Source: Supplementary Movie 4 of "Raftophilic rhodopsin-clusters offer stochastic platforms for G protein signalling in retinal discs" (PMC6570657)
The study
The authors use near-infrared fluorescence microscopy to follow rhodopsin, transducin, PDE6 and a lipid in native disc membranes of bullfrog rod photoreceptors, as single molecules or as many molecules together.

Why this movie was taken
To follow a phospholipid with little affinity for ordered lipids, di-DHA-phosphatidylethanolamine (di-DHA-PE), tagged with the near-infrared dye HiLyte Fluor 750. Bright signal is labelled lipid. The single greyscale panel shows one disc membrane (discs are about 8 µm across), face-on, exposed at the bottom of a mechanically fragmented rod outer segment sitting on glass. Fragments were prepared in darkness; illumination was a highly inclined 750 nm laser. The stated camera rate is 30 frames per second, and the printed clock runs from 0 to 4 sec. The bar is probably 2 µm (from the stated 76 nm pixels). The file has no descriptive caption; the lipid is identified from the text's citation of this movie.

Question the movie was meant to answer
Where in the disc membrane is the labelled lipid, and how do its molecules move between regions of the disc over time?

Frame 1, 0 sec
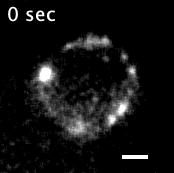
A rod outer segment is a stack of flattened membrane discs, and each face is a fluid bilayer packed with rhodopsin, the receptor that activates transducin and, through it, PDE6. In native discs, polyunsaturated DHA phospholipids keep this membrane fluid, while a sharply curved rim held by peripherin-2 and ROM1 closes its edge; amphibian rims also fold inward as incisures, sometimes more than 20 per disc (PMC10361718). Rhodopsin monomers prefer polyunsaturated lipids, but dimers gain affinity for ordered ones (PMC7006936), so di-DHA-PE, whose kinked chains pack poorly with ordered lipids, probes where the disordered membrane lies. Because 750 nm light is barely absorbed by rhodopsin, the disc is probably close to its dark state.

The lipid is already unevenly distributed. Labelled di-DHA-PE outlines the disc's periphery as a broken ring about 7 µm across, broad and diffuse along one side, while much of the centre is nearly dark. That would fit exclusion from a more ordered, rhodopsin-rich centre, but rhodopsin is not visible here. Uneven label loading, poor contact with the glass, or label in the plasma membrane that sleeves the stack could also make a ring. The brightest rim spots probably hold many molecules, perhaps as lipid aggregates or attached vesicles. Faint central patches suggest that the interior is not wholly closed to the lipid; one frame cannot show exchange.

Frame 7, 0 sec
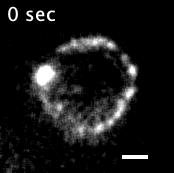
The labelled lipid is mobile, yet it keeps its preference for the rim. Within a fraction of a second, di-DHA-PE patches along the periphery break up, merge and reappear: separate spots on one flank become a nearly continuous arc, while most of the centre stays dark. In fluid bilayers a lipid diffuses at roughly one to a few µm²/s, so molecules could travel about a micrometre in this time. The steady ring is therefore probably a preference continually renewed by moving molecules, not slow spreading of label. The broad side sharpens into a thin rim and then blurs again, perhaps through lipid exchange with the adjoining membrane or slight flexing of the disc edge. Near-simultaneous brightening around the ring fits focus or illumination better than lipid arrival.

Earlier I grouped the bright rim spots as possible aggregates; only the largest stays fixed throughout, one smaller spot recurs in place, and most others reshuffle. Faint central patches change too quickly to trace any molecule crossing inward.

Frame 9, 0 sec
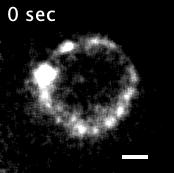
Di-DHA-PE keeps redistributing along the disc rim while the centre stays almost empty, as expected if single molecules move freely but favour the edge. If each movie frame is one camera frame, this interval is under a tenth of a second, time for a fluid-phase lipid to diffuse roughly half a micrometre. Neighbouring stretches change independently: one arc gathers into a compact bright spot, a spot on the opposite flank fades, and diffuse signal along the broad side gives way to several discrete spots. Such local gains and losses fit small numbers of labelled molecules meeting and parting by chance, perhaps with brief trapping at the rim or an incisure.

A thin, faint line now bridges the gap beside the fixed deposit, so the "broken ring" I described probably reflects sparse label there, not missing rim. Rim signal on the deposit's other side brightens and lengthens; lipid may be escaping from it, but no molecule can be followed out of it or into the centre.

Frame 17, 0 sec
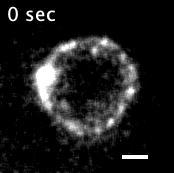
Di-DHA-PE seems to make brief excursions into the membrane just inside the rim, while the disc's middle stays dark. Over roughly a quarter of a second (at 30 frames per second), faint spots appear in turn inside the broad side, beside the deposit's flank and about a micrometre inside the opposite rim. Each fades, blurs or is replaced within a few camera frames. This suggests that the edge is a favoured zone with a soft inner border, not a closed track. No spot can be traced from rim to interior, and molecules drifting in and out of focus could look similar.

At the rim, the compact spot near the deposit holds its place, then loosens into a streak along the edge, as if briefly trapped lipid were released. The deposit's tail dims, then brightens and stays connected. Lipid may be exchanging between them, so this tail may be a more lasting reservoir than the reshuffling spots elsewhere.

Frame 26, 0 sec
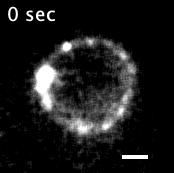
Di-DHA-PE appears to be captured at a recurring site on the rim. Beside the large deposit, the streak gathers within a frame or two into a compact spot, which brightens, shifts a few tenths of a micrometre, then holds still to the end of the interval, roughly a quarter of a second in all at 30 frames per second. The earlier loosening therefore looks less like lasting release than a brief lapse. Several labelled molecules are probably held there, perhaps at an incisure mouth or rim protein cluster, or as a small attached vesicle. Spots on the opposite flank keep reshuffling.

A faint spot about a micrometre inside the rim is followed by one nearer the edge, then one on the edge. If these are one molecule, it returned from interior to rim at a speed typical of fluid lipids, though gaps leave its identity uncertain. Late in the interval, haze spreads inward from the broad side, from lipid excursions or changing focus; the rest of the centre stays dark.

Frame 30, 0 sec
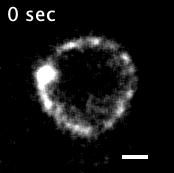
Di-DHA-PE held at the recurring rim site disperses along the edge. The compact spot beside the deposit stays tight at first, sprouts a tail pointing away from the deposit, then dims into a streak nearly 2 µm long whose peak has moved a few tenths of a micrometre. At 30 frames per second this takes about 0.1 second, roughly what diffusion of fluid-phase lipid along a narrow rim would give. The site therefore probably holds molecules only loosely; an intact attached vesicle, which I suggested earlier, now looks less likely. Bleaching or defocus could explain some dimming, but not the lengthening.

Little of the lipid appears to enter the centre: the haze beside the deposit fades, and the middle darkens further. Inside the broad side, haze persists with a faint, roughly radial margin in the last two frames. An incisure could guide or border lipid there, but the signal is too weak to tell. The deposit stays fixed while its tail thins along the rim.

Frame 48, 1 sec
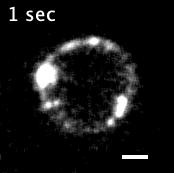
Di-DHA-PE stays concentrated on the flank opposite the deposit through most of this 0.6 second, and gathers tightest there just as the deposit's tail empties. The flank patch dims and rebrightens several times within about 0.1 second, then condenses into a saturated segment about 1.5 µm long with a separate spot beside it. This is probably another favoured stretch of rim, refilled mainly from nearby lipid. Transfer from the tail in so short a time is unlikely: it lies nearly 6 µm away, several times farther than a fluid lipid usually diffuses in 0.1 second.

The tail first extends along the broad side into a nearly continuous arc, then thins to a faint strand and two small spots, one about 0.7 µm inside the rim. My suggestion that it is a lasting reservoir therefore looks wrong. The inner spot could be a molecule leaving the rim, but its path is not seen.

The haze and its radial margin disappear early, weakening the incisure reading. A faint interior spot stands about 1.7 µm inside the broad side for roughly 0.1 second, shifts about 0.4 µm and is lost, as a fluid lipid would, though two emitters are possible. The middle stays dark.

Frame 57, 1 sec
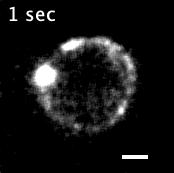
Di-DHA-PE makes its clearest excursion into the disc so far. The faint spot just inside the rim, on the tail side of the deposit, steps inward from about 0.7 to 1.4 µm from the edge in 0.1 second at 30 frames per second, and is brightest at the end. It then dims and drifts partway back. Steps of 0.2 to 0.4 µm per frame are typical of a fluid lipid, so this is probably one molecule or a small cluster, and the interior is probably accessible but disfavoured. Later, haze spreads through the half away from the recurring site, and a faint spot lights briefly nearly 2 µm inside the broad side; defocus could contribute to the haze.

On the flank opposite the deposit, the saturated segment shrinks within two camera frames to a compact spot that keeps its place while dimming. That suggests a second weak capture site. The neighbouring rim fills in, probably partly with released lipid.

The recurring site beside the deposit empties into a broad streak, then regains a bright segment nearly 2 µm long, supporting loose, repeated capture. The deposit's tail briefly refills and fades again, so it does recover, though not as a steady reservoir.

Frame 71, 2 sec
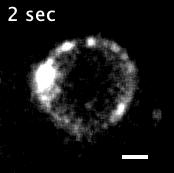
Di-DHA-PE now enters the disc interior from several parts of the rim, and one excursion can be followed most of the way back. Nearly 1.5 µm inside the opposite flank, a bright spot appears, shifts about 0.5 µm toward that flank, then steps outward until it is about 0.6 µm from the edge, all within roughly 0.13 second (at 30 frames per second). It dims for one frame on the way, so its identity is likely rather than certain; the step sizes suit a fluid lipid. Across from the broad side, a streak projects inward from the rim, and within 0.07 second two spots lie about 0.8 and 1.6 µm inside the edge. Both soon vanish. Inside the deposit's tail, a compact spot recurs in most frames, wandering between about 0.6 and 1.2 µm from the edge, so lipid seems to linger just inside this stretch without being fixed.

The recurring site beside the deposit tightens, loosens and tightens again within a few tenths of a micrometre, as repeated weak capture predicts. Opposite, the second site empties, and a spot appears about 1 µm along the rim before lipid regathers at the original place. The deposit's tail also refills repeatedly, so it probably is an exchange zone. A faint particle outside the disc may be unincorporated lipid; its origin is unseen.

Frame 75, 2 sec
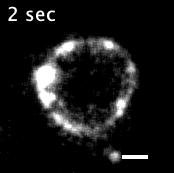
Di-DHA-PE returns from a temporary stop inside the disc to the rim. A spot about 1.3 µm inside the deposit's tail stays in place for about 0.1 second (at 30 frames per second) while it brightens. In the next two camera frames its peak steps outward to about 0.6 µm from the edge, where it joins the tail as an inward bulge. The steps fit a fluid lipid, so the same molecules probably paused and then rejoined the favoured edge, although lipid already in the tail could add to the bulge. A rim spot beyond the recurring site likewise disperses as faint signal appears just under a micrometre inside it. The middle stays dark.

On the opposite flank, the second site loosens into a streak about 2 µm long, then regathers, while the recurring site holds throughout.

Outside the disc, successive spots lie up to nearly 4 µm apart between frames, too far for lipid in a bilayer. They are probably micelles or vesicles in solution. Such lipid could reach the rim from outside, but no docking is seen.

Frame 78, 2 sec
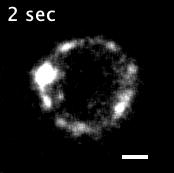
Di-DHA-PE keeps appearing just inside the deposit's tail, but not at one exact point. The tail's inward bulge contracts as a separate spot stands out about 0.9 µm from the edge. The spot then gives way to faint signal nearer the tail, and a spot reappears slightly deeper, roughly half a micrometre from the earlier stop, all within about 0.1 second at 30 frames per second. Lipid is probably wandering between the rim and a zone about a micrometre wide, so slow or confined movement fits better than capture at a single place, though these may be different molecules. A projection from the deposit toward the centre lasts one frame, and the middle stays dark.

The link between deposit and tail breaks and returns as a thin strand, while the tail ends dimmer overall, again fitting exchange. Opposite, two spots at the second site merge into a streak and regather, with diffuse lipid extending along the rim. The recurring site holds but dims, as do other rim stretches, so bleaching or focus may contribute. The particle outside the disc is gone by the next frame, as expected of one moving freely in solution.

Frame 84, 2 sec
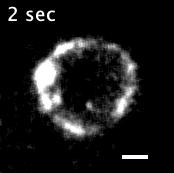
Di-DHA-PE empties from the deposit's tail and refills it within about 0.2 second (at 30 frames per second), which supports fast exchange along this stretch of rim. The spot inside the tail first joins it as an inward bulge; a frame later both have dispersed into a diffuse arc along the broad side, then the tail regathers and reconnects broadly to the deposit. Finally a bright spot stands about 0.9 µm inside the edge, bridged to the tail, so lipid still wanders just inside it.

Another interior spot, nearly 2 µm inside the broad side, appears early, dims for about 0.13 second and brightens again at almost the same place. A spot also lit here about a second earlier, so a fixed place is becoming likely: a small disordered patch, an incisure tip or an immobile dye.

The second site loosens and regathers, while the recurring site stretches until it meets the deposit's edge. A particle lies close outside the rim for one frame, but whether it delivers lipid cannot be told. Part of the late brightening is probably illumination or focus, because specks outside the disc brighten too. The middle stays dark.

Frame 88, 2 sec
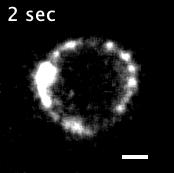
Di-DHA-PE appears to leave the second capture site, opposite the deposit, for the disc interior. Lipid at the site first extends an inward projection, then a separate faint spot stands about 1.3 µm from the site's centre, near where the projection ended. It is gone a frame later, while the site shrinks to a small, dimmer spot. All this takes about 0.13 second (at 30 frames per second), which suits a fluid lipid, though two molecules could give the same sequence.

The bright spot inside the deposit's tail dissolves within one camera frame as the tail becomes continuous with the deposit, so retention there is brief. The other interior spot also blurs into haze and fades, leaving its trapping unproven.

Along the rim beyond the second site, diffuse lipid resolves in the last frame into four spots 1 to 1.5 µm apart. They may mark incisure mouths, but chance clustering or sharper focus is equally plausible. The middle stays nearly empty.

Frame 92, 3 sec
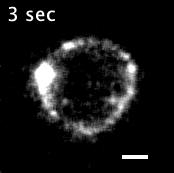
Di-DHA-PE again leaves the second site, on the flank opposite the deposit, and pauses inside the disc without losing contact with the edge for long. The rim spot at that site stretches inward, then a separate spot stands about 1.1 µm from the edge, and lipid near the same place is soon nearer the rim and bridged to it again. At 30 frames per second this takes about 0.13 second, and frame-to-frame shifts of 0.2 to 0.5 µm fit fluid-like exchange with a brief stop, though different molecules may be involved.

Another spot, nearly 2 µm inside the broad side, holds its place for about 0.1 second before fading, which strengthens the case for weak retention there. Faint lipid also keeps appearing inside the deposit's tail.

Along the rim, the tail pinches, refills and thins, while lipid from neighbouring patches probably spreads to fill the sparse arc between the broad side and opposite flank. The four evenly spaced spots partly merge, making fixed incisure mouths less likely. The recurring site loosens and regathers.

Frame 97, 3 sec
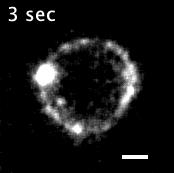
Di-DHA-PE keeps occupying two zones about a micrometre inside the rim, suggesting that lipid lingers just inside the edge. Inside the deposit's tail, a spot dims, reappears, drifts about half a micrometre rimward until it nearly joins the edge, then stands apart again near the same place. Inside the opposite flank, a spot loses its bridge to the rim but stays within about 0.4 µm for 0.1 second (at 30 frames per second) before fading. Both shift by a few tenths of a micrometre from frame to frame, so confined movement in a soft band fits as well as trapping at a point; whether one molecule lingers or several visit in turn is unresolved. The place nearly 2 µm inside the broad side also lights for a frame.

The tail loses its saturated lipid over about 0.07 second, breaking into rim spots that then blur into a streak. Diffuse lipid on the broad side condenses into a spot that stays put to the end, probably local capture, since the tail's bright part lies nearly 4 µm away. The recurring site disperses, regathers and loosens again, while the middle stays nearly empty.

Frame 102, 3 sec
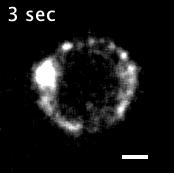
Di-DHA-PE is held at several rim places at once while lipid between them keeps exchanging. On the flank opposite the deposit, the streak resolves into four spots; the middle ones blur away, but two places over 3 µm apart stay occupied for about 0.13 second (at 30 frames per second). One is the second site, which had emptied and now refills; the other lies farther along the flank. Local capture at several favoured stretches of rim therefore seems likelier than one special site. The broad-side spot also persists before spreading into an arc, and the recurring site dims, then regathers brightly.

The spot inside the deposit's tail vanishes as one appears on the rim about 1 µm away. Direct return would be a large but possible step for a single lipid. The tail later fills, and the deposit's saturated edge lengthens along the rim, so nearby lipid probably gathers there or spills from it.

Nearly 2 µm inside the broad side, a faint spot fades for two frames and then returns to the same place, again favouring weak retention. The middle stays nearly empty.

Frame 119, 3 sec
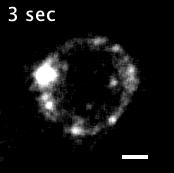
Di-DHA-PE makes a deep excursion from the flank opposite the deposit that can be followed step by step. A compact spot separates from the rim, and in successive camera frames moves from about 0.5 to 1.4 µm inside the edge while also shifting along the disc, in roughly 0.17 second at 30 frames per second. Each step is 0.15 to 0.5 µm, typical of fluid lipid, so one molecule or a small cluster probably passed from rim to interior here.

The faint spot inside the broad side lights again and again within about 0.1 µm of its earlier position. That makes a fixed site much likelier than chance, perhaps an incisure tip, although an immobile blinking dye would look the same. A new faint stopping place appears just inside the deposit.

The deposit's saturated edge retracts within about 0.1 second, so its lengthening was temporary. The recurring site loosens, regathers and finally empties. Opposite, the second site fades to about a third of its brightness, while the other held place stays occupied for most of the interval, so favoured stretches of rim differ in how long they hold lipid. The middle stays nearly empty.

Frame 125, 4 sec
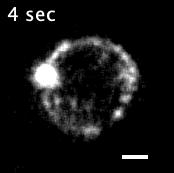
Just after 4 sec, di-DHA-PE still favours the rim even as it enters the disc more broadly. Beside the deposit's tail, a rim spot gives way to one about half a micrometre inward, which shifts up to half a micrometre deeper, lingers and drifts partway back. At 30 frames per second this takes about 0.15 second, consistent with weakly held fluid lipid. Finally, faint patches extend from there toward the broad side's retention site, although focus may add to this haze.

That retention site brightens for two frames, holds within about 0.1 µm, then fades, again supporting a fixed place or an immobile dye. The deep spot inside the opposite flank disperses into haze joining the rim.

The rim of the broad side more than doubles in brightness within 0.1 second, becoming a favoured stretch, as the second site stays dim. The recurring site refills and forms a bright bridge to the deposit. Between the broad side and opposite flank, a rim spot flares, stretches and regathers about 0.6 µm along. The ring has persisted for four seconds while its lipid keeps redistributing, suggesting a dynamic preference, probably for disordered membrane near the rim.

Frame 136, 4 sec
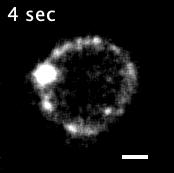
Di-DHA-PE reaches nearly to the disc's middle, its deepest excursion so far, as at least two separate spots. One lights about 2.1 µm inside the rim near the deposit and holds its place for about 0.1 second (at 30 frames per second). While it is still visible, a second spot appears about 1 µm nearer the opposite flank, so the second is not the first after a hop. A frame later one spot stands about 0.6 µm from the disc's middle, and then both are gone. How they entered and left is unseen; diffusion, bleaching or blinking could all contribute. The centre is therefore probably disfavoured rather than impermeable, and short visits would leave it nearly empty on average.

Between the broad side and opposite flank, rim lipid moves inward and pauses about 1 µm from the edge. It vanishes once, then returns within about 0.3 µm, suggesting brief lingering there, though repeat visits or blinking are possible. The broad side's retention site lights brightly three times.

The broad inward spread I described last time was brief: it clears as the tail brightens, fitting return to the rim. The recurring site's bridge to the deposit breaks and re-forms, while the opposite flank concentrates lipid twice and loosens again.

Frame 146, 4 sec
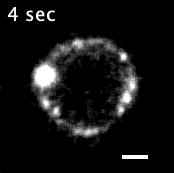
Di-DHA-PE briefly reaches deep into the disc again, then is largely confined to the rim. Faint spots appear within about a micrometre of the centre for roughly 0.1 second (at 30 frames per second). Then a spot about 1 µm from the centre on the deposit's side, nearly 2.5 µm inside the rim, lights faintly, brightens sharply in place and is gone a camera frame later. It lies about 1.5 µm from the previous spot, a long step for one frame, so it is probably another molecule. Neither entry nor exit can be traced, so diffusion, bleaching, or a molecule touching down from solution could explain it. The broad side's retention site lights, blanks and relights within about 0.1 µm, again suggesting weak retention or an immobile blinking dye.

The spot paused inside the broad-side end of the opposite flank fades in place as the adjacent rim brightens, consistent with return to the edge. On that flank, a bright spot stretches along the rim, and lipid ends in three spots about 1 µm apart. The middle one holds for roughly 0.1 second, favouring local capture. The recurring site loosens, regathers about 0.7 µm along and disperses, so it is probably a stretch of rim with several weak sites. The tail empties and refills as before.

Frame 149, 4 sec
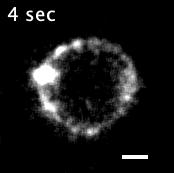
Di-DHA-PE gathers along the rim on both sides of the deposit and spreads out opposite it, again through local reshuffling rather than one-way flow. Over about 0.1 second (at 30 frames per second), two spots in the tail, nearly 1 µm apart, merge into a streak reaching the deposit. The recurring site condenses from diffuse lipid into a saturated segment, while a spot about 1.3 µm farther along fades and relights in place, supporting several weak sites on that stretch.

Opposite, the three spots blur into a broad arc within two frames, then the middle one reappears within about 0.1 µm. Each occupancy there is brief, but the favoured place itself seems to outlast it.

The broad side's retention site lights, dims and returns as a short streak, so fixed weak retention or a blinking dye remains likely. Faint lipid appears twice about 1.5 µm inside the rim across from the broad side, finally nearly bridged to it. The centre stays nearly empty.

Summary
A rod disc is a fluid bilayer crowded with rhodopsin and closed by a curved, protein-lined rim. Labelled di-DHA-PE, whose kinked chains pack poorly with ordered lipids, favours a peripheral ring about 7 µm across from 0 to 4 sec, with a softer band reaching about a micrometre inward, although its molecules never stay arranged the same way.

At 0 sec the ring is broken and diffuse along one side. Within that second it becomes nearly continuous as patches spread and merge, and the whole ring brightens together, probably from focus or illumination. Rim patches gather and disperse over roughly 0.1 to 0.3 second, and little trace of an individual patch remains after a second. Favoured stretches last longer: the rim beside the deposit is favoured in every second, while the site opposite fades after about 3 sec and other stretches take over. From 1 sec, spots leave the rim; some can be followed frame by frame, one moving from about 0.5 to 1.4 µm inside in under 0.2 second at 3 sec. At 4 sec a few stand near the centre. The centre nevertheless stays nearly empty, so exchange continually renews the uneven distribution, probably through a preference for disordered membrane near the edge.

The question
The movie answers this partly. It clearly shows where most of the labelled lipid is: in a rim-enriched band with a sparse centre, from 0 to 4 sec. The display cuts off weak signal, so how much remains in the centre cannot be measured. Local redistribution along the rim is also clear.

Movement between rim and interior is well supported. About three in ten clear interior spots have a neighbour within half a micrometre in the next frame, against about one in twenty for frames a second apart, so some are moving molecules or small clusters. Their short steps suggest about 0.6 to 1 µm²/s, probably an underestimate because long steps are lost; a lipid dye in a supported bilayer moves at 2 to 3 (PMC4704007). Most spots still cannot be followed, and blinking, bleaching and focus remain possible.

The movie cannot show that rhodopsin or ordered lipids exclude di-DHA-PE, because neither is labelled. Two other movies of the study show discs with signal filling the face, so a dark centre is not inevitable in these preparations. Uneven glass contact in this disc, or label in the plasma membrane around the stack, could still contribute to the ring.

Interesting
1. One interior place, nearly 2 µm inside the broad side, lights repeatedly in every second from 1 to 4 sec. It is the only clear fixed spot in the interior when the whole movie is averaged, and it grows brighter while the rim dims. It could be a small disordered patch or an incisure tip; an immobile blinking dye is also possible. Frog discs can carry about 20 incisures (PMC10361718), yet no radial lines appear in the average, so incisures do not obviously guide this lipid. A fixed place is very likely, its identity uncertain. Test by labelling incisures with peripherin-2 antibody and comparing dye-only controls.

2. Just inside the deposit's tail, a spot can be followed with gaps for nearly a second from late 1 sec through 2 sec, wandering within about a micrometre instead of spreading away. Lipid there may be confined between the rim and an ordered interior. I am moderately confident of the lingering, less so that it is one molecule. Test with sparse labelling, faster tracking and comparison with a saturated lipid.

3. The deposit stays in place and bright while its tail empties and refills, so it may exchange lipid with the rim. Confidence is low, because it is saturated and nearby rim lipid could supply the tail. Test by photobleaching the tail, or the deposit, and measuring recovery.

